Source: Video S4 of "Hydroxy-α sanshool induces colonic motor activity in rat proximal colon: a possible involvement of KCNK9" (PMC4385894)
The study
The authors keep isolated segments of rat proximal colon in an organ bath, record intraluminal pressure and video, and test compounds from the Japanese medicine TU-100 and drugs acting on TRP or KCNK potassium channels.

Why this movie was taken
It shows one segment before ("Pre") and with 30 µM hydroxy-β sanshool (HBS), a geometrical isomer of hydroxy-α sanshool, earlier reported to block KCNK3 and activate TRPV1/TRPA1. The 2-3 cm segment, from a male Sprague-Dawley rat, is tied at both ends to ports, in warm Krebs solution (34-35°C) under about 4 cmH2O luminal pressure. Drugs are added to the bath, on the serosal side. Ordinary video, no fluorescent marker. Which end is oral is not labelled; playback speed, clock and scale bar are not given.

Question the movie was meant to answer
Does the shape or movement of the colon segment differ between the untreated period and HBS, and if so, how?

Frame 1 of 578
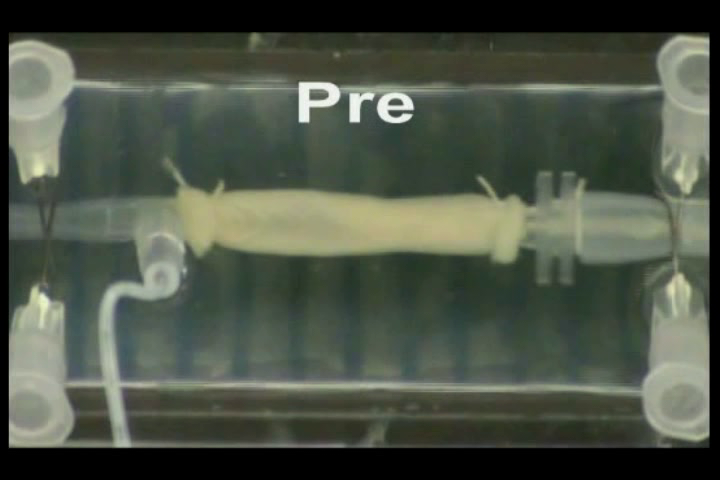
The system is a living segment of rat proximal colon, cut off from brain and spinal cord but still carrying its own motor circuitry. Its wall has an inner circular muscle layer that narrows the tube and an outer longitudinal layer that shortens it. In the gut generally, interstitial cells of Cajal pace these muscles, while myenteric neurons sense stretch and drive or inhibit them, using acetylcholine and tachykinins to excite and nitric oxide and purines to relax. Here, about 4 cmH2O of luminal pressure supplies the stretch, and because both ends are tied to ports, circular contraction should show as narrowing and a pressure change.

HBS will reach the wall from the serosal side. If it blocks KCNK3, it could depolarise muscle, pacemaker cells or neurons; if it opens TRPV1 or TRPA1, it could excite sensory endings or, for TRPA1, enterochromaffin cells. Shape alone will not separate these routes.

Now, untreated, the colon is distended and only weakly constricted: the half beside the side-arm port bulges, with a paler, more see-through patch suggesting stretched wall over fluid, and the other half is slightly narrower, probably from modest circular tone. No ring closes the lumen. One frame cannot tell whether this narrowing is steady or part of a passing wave.

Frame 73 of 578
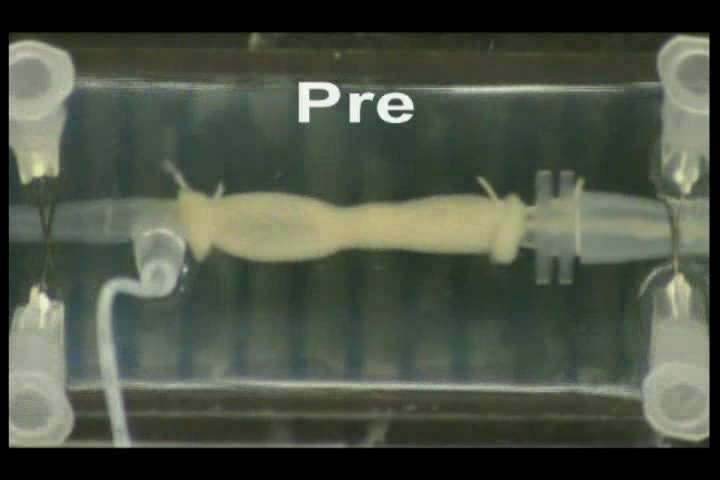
The untreated colon is contracting on its own: circular muscle near mid-segment tightens into a waist, answering the earlier question, since the narrowing is changing rather than steady tone. Early on, the wall shows shallow ripples along its edges. These smooth out as one broad constriction gathers. It spreads toward the side-arm port by recruiting muscle there, so the narrowest point shifts by roughly a sixth of the segment's length. It then deepens where it stands instead of travelling on. Mid-segment wall loses about a quarter of its width or a little more but does not close the lumen.

The compartment beside the port rounds up and widens slightly, so its wall is yielding, probably to fluid squeezed from the contracting region. Passive filling could explain this; nitrergic or purinergic relaxation beside the contraction could add to it. In whole rat colon, ripples are shallow rhythmic ring contractions commonest proximally, whereas long propagating contractions are lost when nerves are blocked, although muscle stimulated with bethanechol can still make similar ones [PMC3618275]. This waist could therefore be neural, myogenic or both, and with no oral end marked and little travel it cannot be called propulsive.

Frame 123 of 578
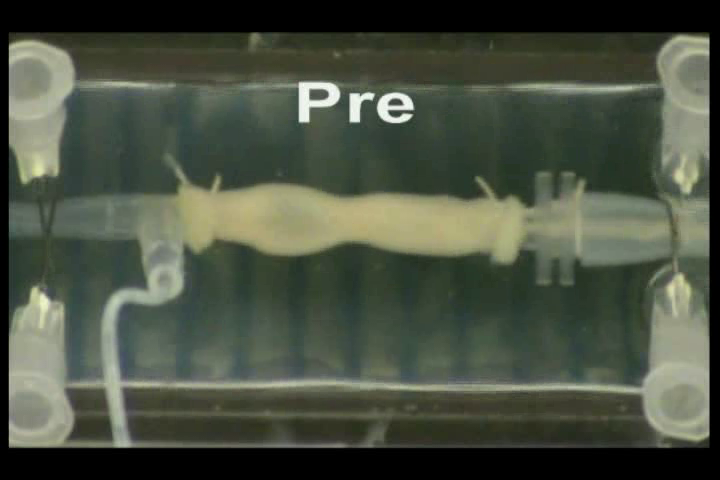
The colon is moving its contraction to a new place: circular muscle beside the side-arm port starts to tighten while the mid-segment contraction begins to let go. At first the waist holds and even tightens slightly, and the port-side compartment widens by about 6%, as expected if fluid is pressed into yielding wall. Then the wall next to the port tie draws in, so the bulge becomes shorter and rounder and its widest point moves toward mid-segment. Over the same period the waist reopens by about a tenth and the muscle on its far side relaxes more, so the contracted zone shortens and the far half becomes fuller, probably because fluid is pushed back through the reopening lumen.

This shows that the bulging wall near the port was not inert; it can contract in its turn. The new narrowing could be the earlier contraction reappearing toward the port, or a separate contraction starting there; the bulge left between the two and the nearly fixed position of the waist favour the second, but do not prove it. The distance between ties barely changes, so the ties hold length fixed and any longitudinal muscle force would not appear as shortening.

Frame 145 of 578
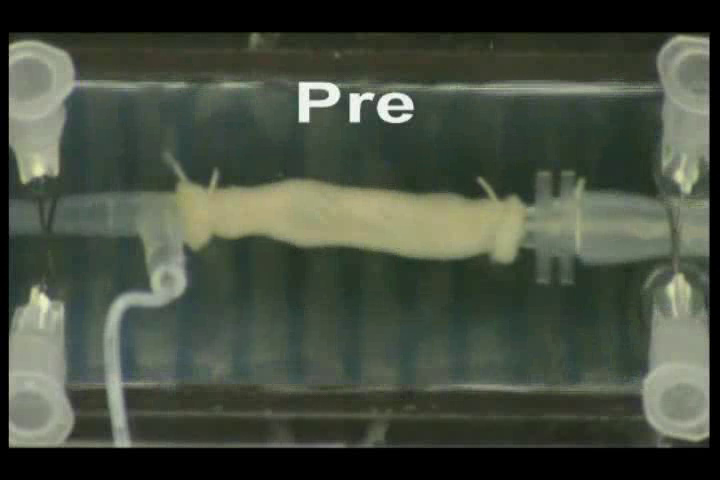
The mid-segment circular muscle holds its waist briefly and then relaxes, while the muscle beside the port stays contracted. The waist reopens suddenly, in a step that may hide a short gap in the recording, and keeps widening until it is barely visible. As it opens, the port-side bulge shrinks and its see-through patch fades, as expected if the wall there is less stretched and thicker. The far half becomes fuller and bows a little between its ties, so fluid has probably moved into it, though some could also leave through the ports.

The waist fades where it stands rather than travelling to the port, and a small notch sharpens near the port tie with bulge still between. This strengthens the case for two separate contraction sites. The waist's relaxation could be excitation ending, active nitrergic or purinergic inhibition, or both. Untreated colon therefore alternates constriction and refilling without closing its lumen.

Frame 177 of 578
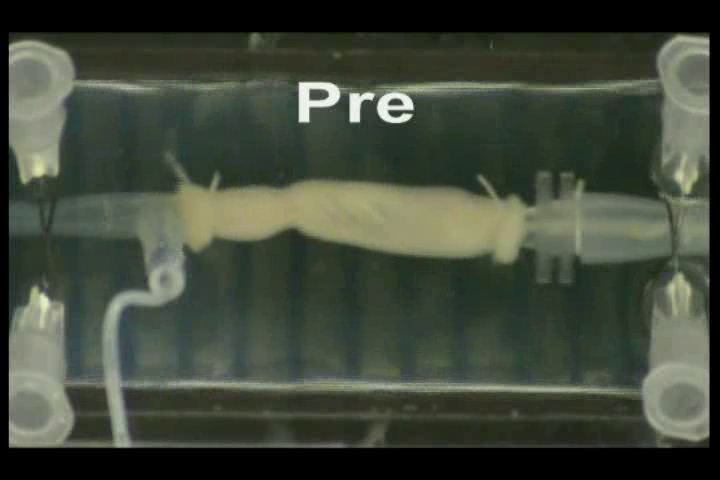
The circular muscle near the port is now making a travelling ring. The shallow notch there deepens into a waist roughly 60% as wide as the full region beyond it. It moves away from the port by a little over a tenth of the segment's length, at a fairly even pace. Behind it the wall near the tie widens slightly into a small compartment, so that muscle is relaxing and probably refilling. Ahead, the last trace of the mid-segment waist disappears and the far half becomes one smooth, full chamber.

This supports a separate contraction near the port. It is also the first contraction here to travel clearly, since the mid-segment waist formed and faded almost in place. Stretch-activated myenteric reflexes probably sustain such a ring, though myogenic spread is possible. The far wall could widen from displaced fluid, descending inhibition or both. Its oblique striations grow clearer, probably the oblique mucosal folds typical of rat proximal colon. The outline shows no full closure.

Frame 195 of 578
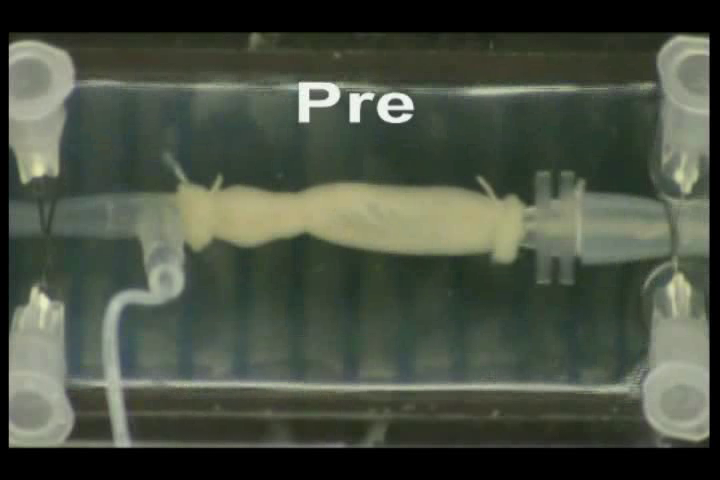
The ring of contracted circular muscle keeps advancing away from the port at much the same pace as before, covering about 6% of the segment's length. Its waist does not narrow further. It looks sharper mainly because the wall behind it relaxes: the compartment next to the port tie widens by roughly a tenth and becomes rounder, and the upper edge now dips along with the lower one, so contraction shows on both sides of the tube.

Contraction at the leading edge and release behind it is how a ring travels, probably with myenteric excitation recruiting new muscle while the earlier muscle repolarises. The far chamber shortens a little without clearly widening, so some fluid probably slips back through the unclosed ring, or through the port, to refill the compartment behind. In untreated colon, this ring is therefore acting more as a partial, mixing constriction than a sealed, emptying one, though outline alone cannot show flow.

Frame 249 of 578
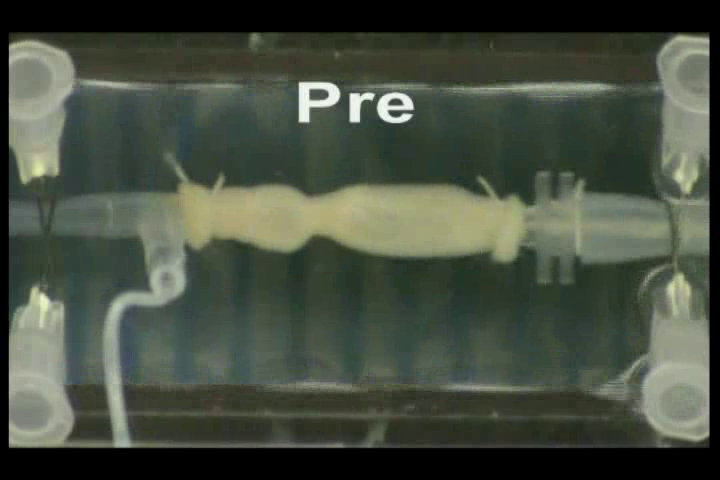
The ring of circular contraction slows until it nearly stalls, while the muscle behind it organises into a new pattern. The ring moves about 7% of the segment's length further from the port, almost all of it early, and tightens by roughly a tenth without visibly closing. Its two sides now line up into a more symmetrical waist.

Just behind it, the wall yields: the bulge widens by roughly a tenth, its widest point shifts from near the port tie to right up against the ring, and its centre turns more see-through, as expected of a stretched wall over fluid. Meanwhile the muscle next to the tie draws in to form a narrower neck, probably a second contraction starting in the ring's wake and pushing fluid into the bulge. Simple elastic reshaping could contribute.

The far chamber widens by about 6% and loses its distinct oblique folds, perhaps because its mucosa is being stretched flat as fluid is squeezed ahead of the tightening ring. Untreated colon can thus apparently re-excite muscle that recently relaxed, before the earlier ring has gone. Myenteric reflexes to the refilling stretch or a pacemaker rhythm could trigger this.

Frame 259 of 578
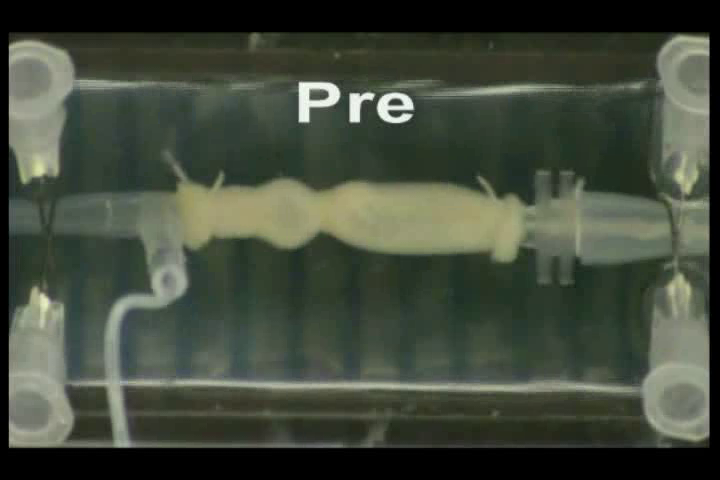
The colon is trapping its small bulge between two contractions: the ring of circular muscle ahead stays almost in place, while the new contraction near the port tie tightens. This supports the earlier suspicion of a second contraction. The neck now runs a few percent of the segment's length further from the tie, and its meeting with the bulge becomes an abrupt shoulder on both sides. The bulge grows shorter and nearly spherical and gains about 5% in width, and its centre stays see-through, as expected if its muscle is yielding under fluid.

The contractions are therefore out of step: one site is recruiting more muscle while the older ring has passed its tightest and opens by about 6%. Myenteric excitation or spread through the pacemaker network could drive this recruitment; local inhibition might keep the bulge slack, but passive stretch could suffice. The bulge and neighbouring wall also bow slightly sideways, probably because shortening is restrained by the ties. In untreated colon, this resembles segmentation, though still without visible closure.

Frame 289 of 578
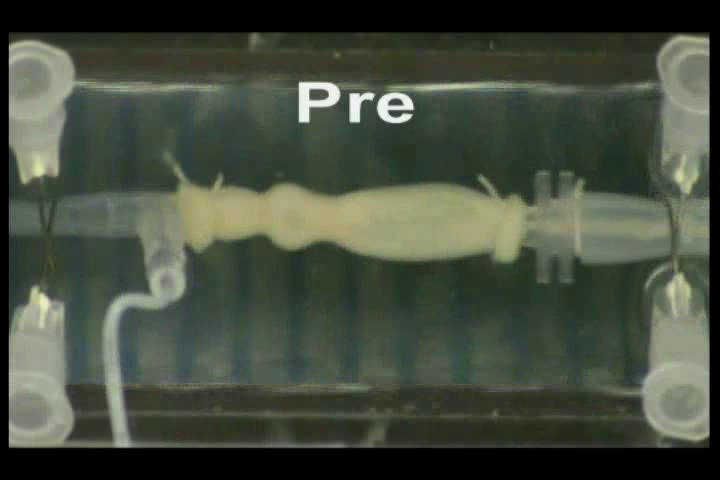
The colon is handing contraction from the older ring to the younger one. The leading ring becomes gradually shallower and barely moves, so its muscle is letting go. The trailing contraction deepens throughout, its neck narrowing by about a sixth. It first spreads back toward the port, while the trapped bulge loses its roundness. Then it concentrates into a distinct notch beside the bulge, while the wall between the notch and the tie rounds out a little. This late shift toward the far half with release behind suggests that the second contraction is setting off in the first one's direction.

The leading ring also lengthens into a gentle taper as circular muscle at the far chamber's near shoulder draws in. Myenteric excitation or pacemaker coupling could recruit this muscle. The bulge narrows slightly and loses its see-through centre, while the far chamber widens by roughly 6%. Fluid has probably passed through the opening ring, with descending inhibition possibly helping the chamber yield. This untreated activity now looks more like successive partial waves than fixed segmentation.

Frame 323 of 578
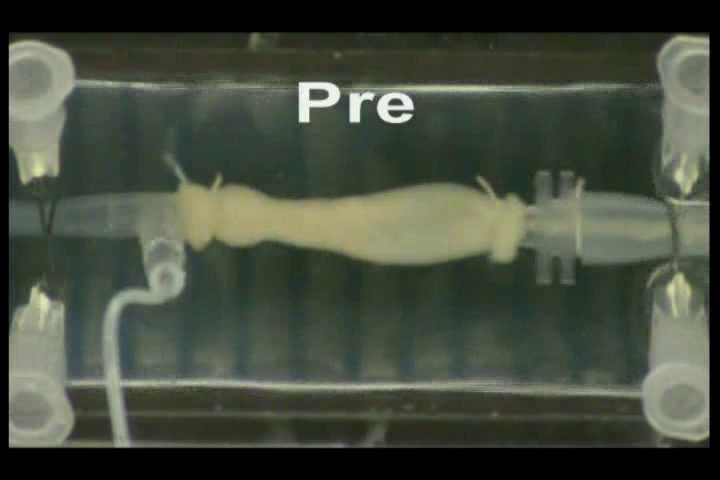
The colon's trailing contraction takes over as the muscle ahead of it, slack until now, is recruited. The notch deepens by about a tenth while still near the port, and its leading edge then spreads through the trapped bulge, which flattens steadily and is gone before the end, its site losing about a third of its width. The bulge scarcely travels as it collapses, so this is mostly muscle switching on in place. The older ring meanwhile relaxes by about a sixth and leaves only a gentle taper. The result is one opaque neck spanning nearly a third of the segment, tightest on the port side, where it is about half as wide as the far chamber.

The muscle next to the port tie relaxes meanwhile, and its compartment widens by roughly 15% and rounds up. The far chamber becomes more see-through and about 4% wider, as expected if the bulge's fluid went that way, though some may have gone back into the port compartment. Myenteric excitation, perhaps triggered by the bulge's stretch, or pacemaker coupling could recruit such a long zone. The untreated colon can therefore make extended contractions as well as narrow rings, still without visible closure.

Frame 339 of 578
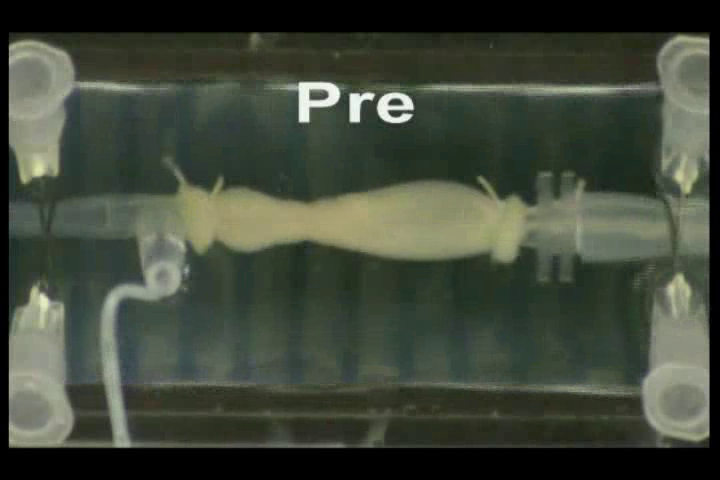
The colon's contracted zone becomes a single narrow ring that runs quickly away from the port. The narrowest point moves by roughly a tenth of the segment's length in this short time, faster than the first ring did. Muscle at its new position tightens by about a fifth, while muscle at the former notch relaxes by a similar or slightly smaller amount, so recruitment ahead and release behind both carry the ring. The port compartment lengthens toward the far half and the old notch opens into a smooth taper. The ring itself tightens only modestly and shows no visible closure.

The long zone was therefore a passing stage of a second wave that set out beside the port. Its rear is repolarising, perhaps helped by nitrergic or purinergic inhibition, while myenteric excitation or pacemaker coupling probably recruits its front. The far chamber keeps its width and does not visibly gain volume, so the port compartment has probably refilled through its port, through the unclosed ring, or both. Untreated colon thus continues its partial waves away from the port.

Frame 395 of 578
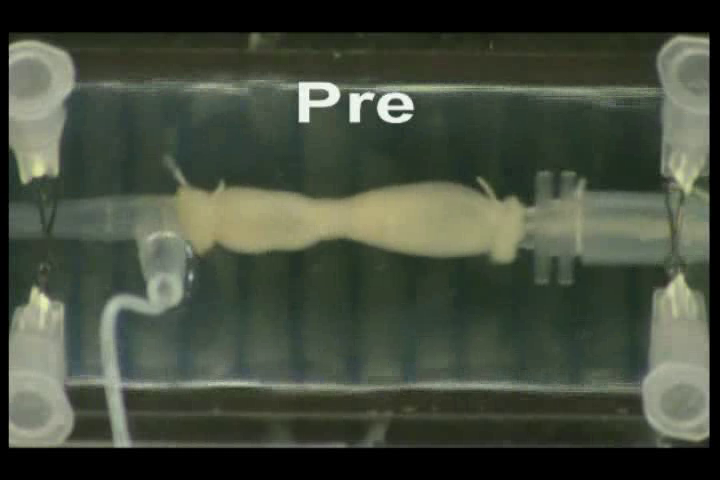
The untreated colon is carrying its narrow ring farther from the port, still recruiting circular muscle ahead as well as releasing it behind. The narrowest point moves by a little over a tenth of the segment's length, with a pause partway, and keeps about the same width, ending as a short, even band about half as wide as the far chamber, without visible closure. The far chamber's near shoulder draws in as the ring arrives.

Behind the ring, the port compartment lengthens by about the distance the ring travels and widens slightly, with a rounder shoulder, so that muscle has relaxed and probably refilled. The far chamber shortens and loses about 5% of its width. Fluid has probably left it backward through the open ring or out through its own port.

Sequential myenteric excitation could drive this travel, with inhibition aiding release behind, but pacemaker coupling could also carry it.

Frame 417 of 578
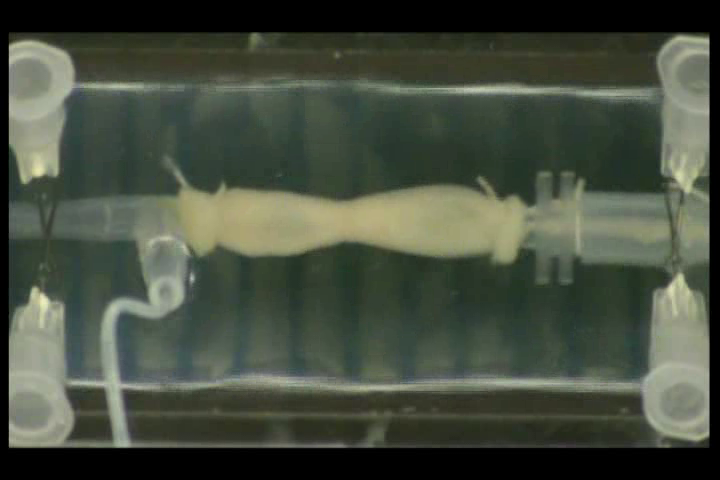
The colon's ring of circular contraction has slowed and begun to slacken: it moves only about 2% of the segment's length farther from the side-arm port and opens by roughly 6%. Its rear releases first: the short, even band becomes a sharper waist with sloping shoulders as muscle on the port side lets go. The near shoulder of the far chamber still tapers in by a few percent, so new muscle is being recruited ahead, though weakly. The ring remains a little over half as wide as the far chamber, and the lumen does not visibly close.

The port compartment lengthens slightly with the ring, while the far chamber does not widen. Fluid has probably slipped back through the open ring or left by the far port, so this remains a partial wave. Repolarisation at the rear may now be outpacing excitation at the front, whether neural or pacemaker-coupled.

The "Pre" label disappears partway through, but the motion continues without a jump and no HBS label has appeared. Nothing here can yet be credited to the drug.

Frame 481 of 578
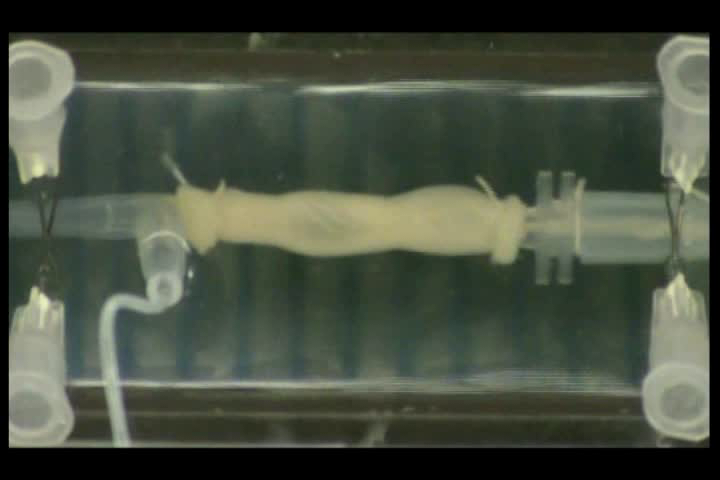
The colon releases its leading ring while a fresh contraction follows from the port side. At first the ring moves on by about a tenth of the segment's length, loosening somewhat and then tightening again, while circular muscle next to the port tie begins to narrow, by about a quarter in all, and the bulge's widest point shifts toward mid-segment. Then the ring opens quickly: its waist goes from about 65% to nearly 80% of the bulge's width. What remains lies nearer the far tie, mainly because the muscle behind relaxes while that ahead keeps the narrowing it already had.

The ring's muscle is probably repolarising, perhaps helped by nitrergic or purinergic inhibition from the stretched bulge, so the wave dies before it reaches the far tie. The far chamber shortens and narrows slightly, so it has probably lost fluid back through the open ring or out of its port. Oblique folds reappear in the bulge, as expected of relaxed, stretched wall. The trailing contraction repeats the earlier re-excitation near the port, suggesting a recurring initiation site there. No HBS label has appeared, so none of this can be assigned to the drug.

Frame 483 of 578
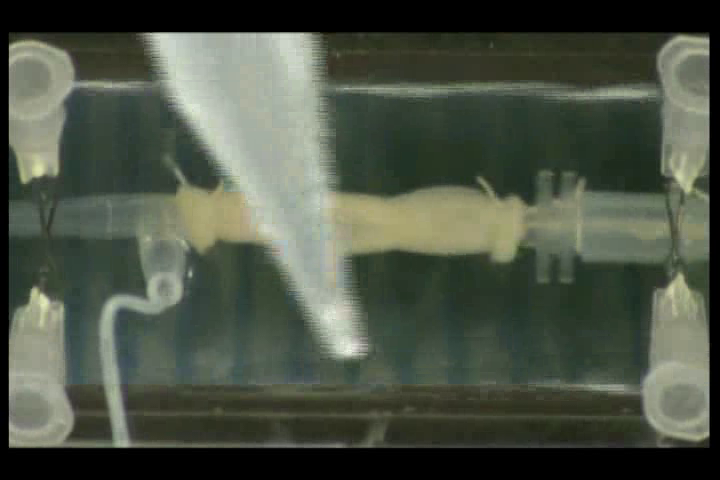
The colon has not visibly changed its contraction pattern, but its surroundings are probably about to change: a pipette tip is now in or over the bath beside the segment, most likely to deliver HBS, although no label or visible fluid confirms release. The exposed wall keeps the shape it had just before, with a tightened neck at the port tie and only a shallow remnant waist before the far chamber. The pipette hides the bulge, so that muscle cannot be judged.

This sets the baseline for the drug. The leading ring has mostly relaxed while the port-side contraction is still active, so a new ring leaving the port soon afterwards could simply be the next spontaneous wave. HBS added to the bath would meet serosa and longitudinal muscle first, then the myenteric plexus and circular muscle, and the mucosa last. An early effect would therefore more probably start in outer-wall nerves or muscle than in enterochromaffin cells.

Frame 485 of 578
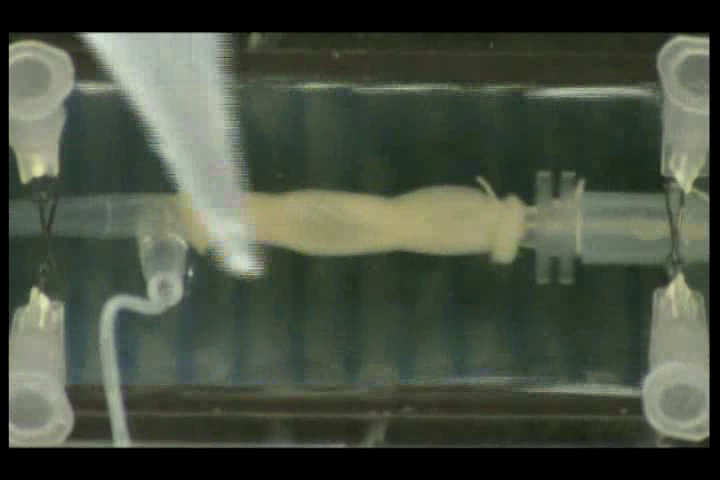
The colon shows no clear response yet: over this very brief interval, its exposed wall keeps the same shape while the pipette tip sweeps across it toward the port, probably spreading HBS along the bath. A boundary appears briefly near the tip, which could be the liquid level inside it or the bath surface, so release is still not proven.

The tip's movement uncovers the bulge that was hidden in the last note. Its muscle is relaxed and distended, with a see-through centre and oblique folds, between the tapering neck on the port side and a shallow waist about four-fifths as wide as the bulge. This is the state left by the untreated wave, and it completes the baseline. Any drug would still have to mix and diffuse through the serosa and longitudinal muscle to reach the myenteric plexus, so an unchanged shape this early says nothing about whether HBS acts.

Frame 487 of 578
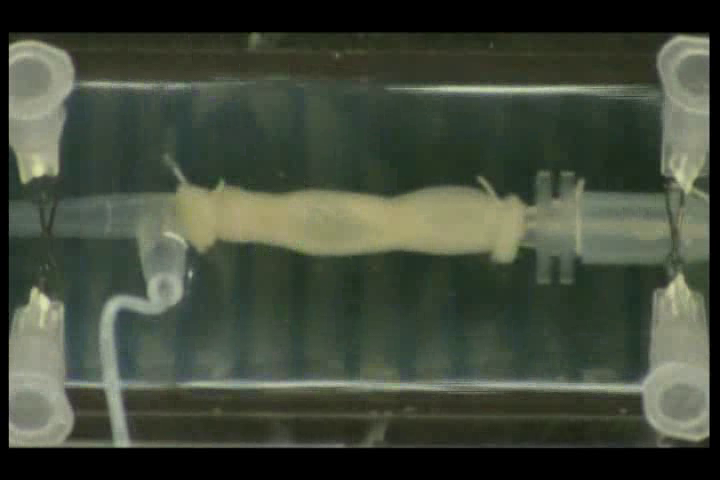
The colon still shows no response: over these two frame steps its wall keeps the same outline while the pipette is withdrawn, so the pipette's passage triggered no immediate contraction. Light reflected from the bath surface shifts as the tip leaves, so the fluid was probably disturbed, but this does not prove that HBS was delivered, and no drug label has appeared.

The whole segment is now visible. Circular muscle beside the port tie holds a neck about three-quarters as wide as the relaxed bulge, and the old ring's muscle keeps a waist about 80% as wide. The trailing contraction is therefore still active but not yet visibly advancing. If HBS is in the bath, it must still mix and penetrate the wall. A useful sign of drug action would be a departure from the untreated repertoire, such as lasting tone, closure or a change in wave rate, rather than just another ring from this neck.

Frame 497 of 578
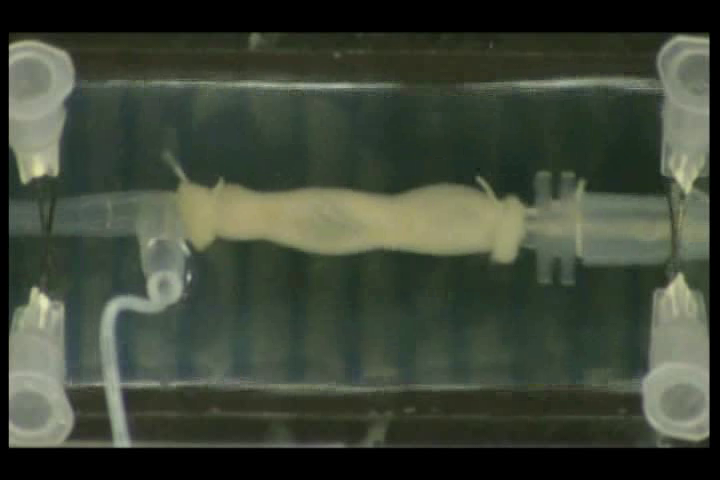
The colon's trailing contraction is tightening and starting to leave the port, as the untreated pattern predicted. The narrowest part of the neck closes in by about 7% and lies a percent or two of the segment's length farther on, against the bulge, so circular muscle there is being recruited. Muscle next to the port tie stays wider, so the wall there rounds out into a small compartment.

The bulge keeps nearly the same width while its widest point moves away from the port. Its see-through centre and oblique folds stand out more, as expected of relaxed muscle stretched over fluid. The old ring's waist persists at the same width, so its circular muscle has stopped relaxing but is not visibly regaining tone.

Myenteric excitation or pacemaker coupling could drive this, as before. There is still no drug label, closure or general narrowing, so if HBS is present, it has not yet visibly altered the untreated repertoire.

